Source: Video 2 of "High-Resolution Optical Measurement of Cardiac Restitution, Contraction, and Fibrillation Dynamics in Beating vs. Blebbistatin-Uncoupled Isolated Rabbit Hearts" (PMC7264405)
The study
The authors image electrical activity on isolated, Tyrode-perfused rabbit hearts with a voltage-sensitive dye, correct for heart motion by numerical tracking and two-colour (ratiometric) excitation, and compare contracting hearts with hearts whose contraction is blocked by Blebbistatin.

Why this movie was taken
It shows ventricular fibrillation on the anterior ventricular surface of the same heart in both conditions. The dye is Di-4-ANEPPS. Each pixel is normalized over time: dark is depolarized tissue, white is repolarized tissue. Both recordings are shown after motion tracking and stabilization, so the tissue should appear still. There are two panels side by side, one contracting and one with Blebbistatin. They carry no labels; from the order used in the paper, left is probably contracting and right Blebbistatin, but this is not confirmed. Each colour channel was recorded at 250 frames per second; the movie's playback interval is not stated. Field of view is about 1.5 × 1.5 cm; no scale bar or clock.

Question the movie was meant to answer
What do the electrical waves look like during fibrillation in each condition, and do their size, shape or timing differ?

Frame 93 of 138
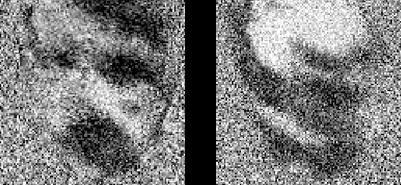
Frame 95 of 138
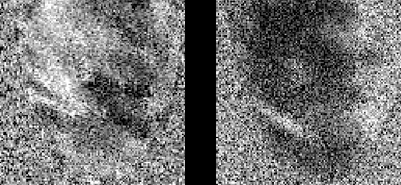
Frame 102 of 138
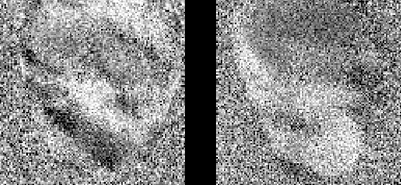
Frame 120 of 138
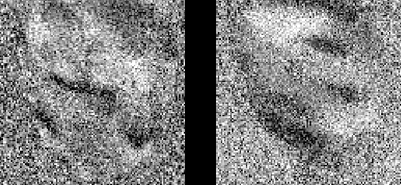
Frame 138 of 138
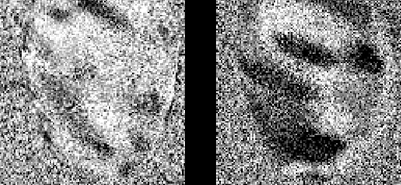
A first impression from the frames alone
Tissue skipped by one wave is the first of its surroundings to depolarize and may seed the next wave. Seen: at frame 114 a broad depolarized wave surrounds a small repolarized island. At frame 118 the island is still bright while its surroundings fade. At frame 120 a compact depolarized patch appears at or within the island's footprint, with recovered tissue beside it. At 122 it is larger, and by 126 it is a broad oblique wave across the upper wall. Established: a locally blocked region that stays out of phase can be excited late and return the impulse to recovered neighbours. Inference: this could be a visible case of block leading to reflection or micro-re-entry that helps maintain fibrillation. Note 17 saw the late excitation, and note 18 described the later upper wave separately. The new point is that the two may be continuous. A breakthrough from deeper muscle at the same place is the main alternative.

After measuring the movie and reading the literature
Bypassed heart patch later starts a wave
In one fibrillating rabbit heart, a small surface patch that an electrical wave went around later fired at one edge and produced about half of the next broad wave there, most likely because activity surfaced from deeper muscle; 2 of 6 such patches were followed by a new wave starting inside them.

What cannot be tested comes first. The depth of the source is invisible in a surface recording, and a splice at frames 126/127 hides what the new wave went on to do. A claim that this patch helps maintain fibrillation therefore has no support here. The surface re-entry version was tested and came out against.

What is seen: at frames 110-113 in the Blebbistatin-treated heart, a depolarizing wave goes around a patch of about 6 mm2, which stays bright (163 v 88 for its ring at f114; SE about 1.5). By f120-121 the contrast inverts. The first tissue to fire is a strip at the patch's lower-right rim, (117,49), t=119.3, agreeing within 0.3 px between two independent half-images and lying wholly inside the patch. It spreads up and left at 18 px per frame and is traceable to f126.

Two corrections. It is first only among immediate neighbours: a wave along the upper edge, within 24 px, fired at about f115-118. And about half of the broad f126 wave came from the right flank.

How often? Of six bypassed patches found, two were followed by an isolated onset inside their footprint (f114 and f83) and four were not. Isolated onsets also arise without a patch. No chance rate is known.

Why skipped? The patch had not fully recovered and showed a weak dip at f107-111, which suggests block in less recovered tissue. Why did it fire? No surface front reaches it: the upper wave stops about 2 mm short, and the strip between fires after the patch. A phase singularity sits near the rim, but tissue around it does not fire in rotating order, and the start is no closer to a singularity than a random point (chance 0.23-0.50). The simplest reading is a wave surfacing from deeper muscle (about 65%, inferred). Reflection, surface re-entry and a thin unseen surface path remain possible.

The paper does not describe or plot the event; Figs 9-12 were viewed. Target patterns and hidden filaments in fibrillating rabbit hearts are known (PMC4637469; PMC6536150). What remains is one well-timed example, in one heart, of a bypassed patch that is also the next wave's starting point.

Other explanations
1. Surface micro-re-entry around the island's lower-right rim (about 12%; lowered after testing). For: a +1 phase singularity at x 129-135, y 45-54, f118-124, at three smoothing scales. Against, tested: around circles of 12 and 18 px about (132,47), the right half fires almost together at f111-112 and the left at about f119-120, with no ordered rotation, and most of the right half has no clear second firing by f124. The start's distance to the nearest singularity, 15-23 px, is what a random heart pixel would show (chance 0.23-0.50). The singularity may simply mark the end of the block line.

2. Reflection or electrotonic re-excitation from the still depolarized right flank (about 12%). For: the flank is still dark, about 110-120, at f119. Against: it had been repolarizing for about 7 frames. No test separates this from breakthrough.

3. Ordinary surface entry of the upper-edge wave (about 8%). For: that wave fired at f115-118, just before, and lies within 24 px. Against: the strip between fires later.

4. Artefact (under 3%): against are split-half agreement, SE and no splice within the event.

5. Triggered or automatic focus: untested; no repeated firing seen before the splice.

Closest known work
Nearest opened: PMC4637469 (passages). Rabbit ventricular fibrillation, experiment and simulation: surface patterns of short-lived re-entrant waves and target patterns, with hidden filaments below. Same: species, isolated surface emergence, subsurface cause. Differs: does not, in the passages read, follow a bypassed patch that becomes the next origin.

PMC6536150 (passages): simulated rabbit fibrillation; U-shaped filaments give breakthrough on one surface. Same mechanism class; simulation only.

PMC4850202 (passages): review listing incomplete re-entry and epicardial breakthrough in sheep atrial fibrillation (Gray 1996) and citing intramural re-entry in swine ventricles (Valderrabano 2001); those originals not opened.

PMC12669194 (passages): automatic tracking of wave emergence, split and merger in simulations and cell cultures; method only.

PMC11802512: search opening only.

What is left as new: only the timing map of one bypassed patch that is also the next wave's start, with 2 of 6 such patches followed by an onset inside.

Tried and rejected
Surface rotation about the rim singularity: circle timing shows no ordered rotation, and proximity to a singularity is at chance; this reverses my first preference. Surface entry along four profiles: no bridging front. Splice or duplicates in the event: none. Noise as the source of the early site: split halves agree. Islands as reliable seeds: 4 of 6 were not. The island detector depends on thresholds, so 6 is a rough count, and the f83 island is only 351 px (117 of the 146 px patch at f91 lie inside it). No chance rate was computed for onsets inside footprints across the movie. Frame interval: not stated; periods of 19.7 and 8.1 frames against about 6.5 and 14.3 Hz read from Fig 9F, heart 4, suggest about 8 ms, an estimate. Ten searches in open papers do not establish priority.

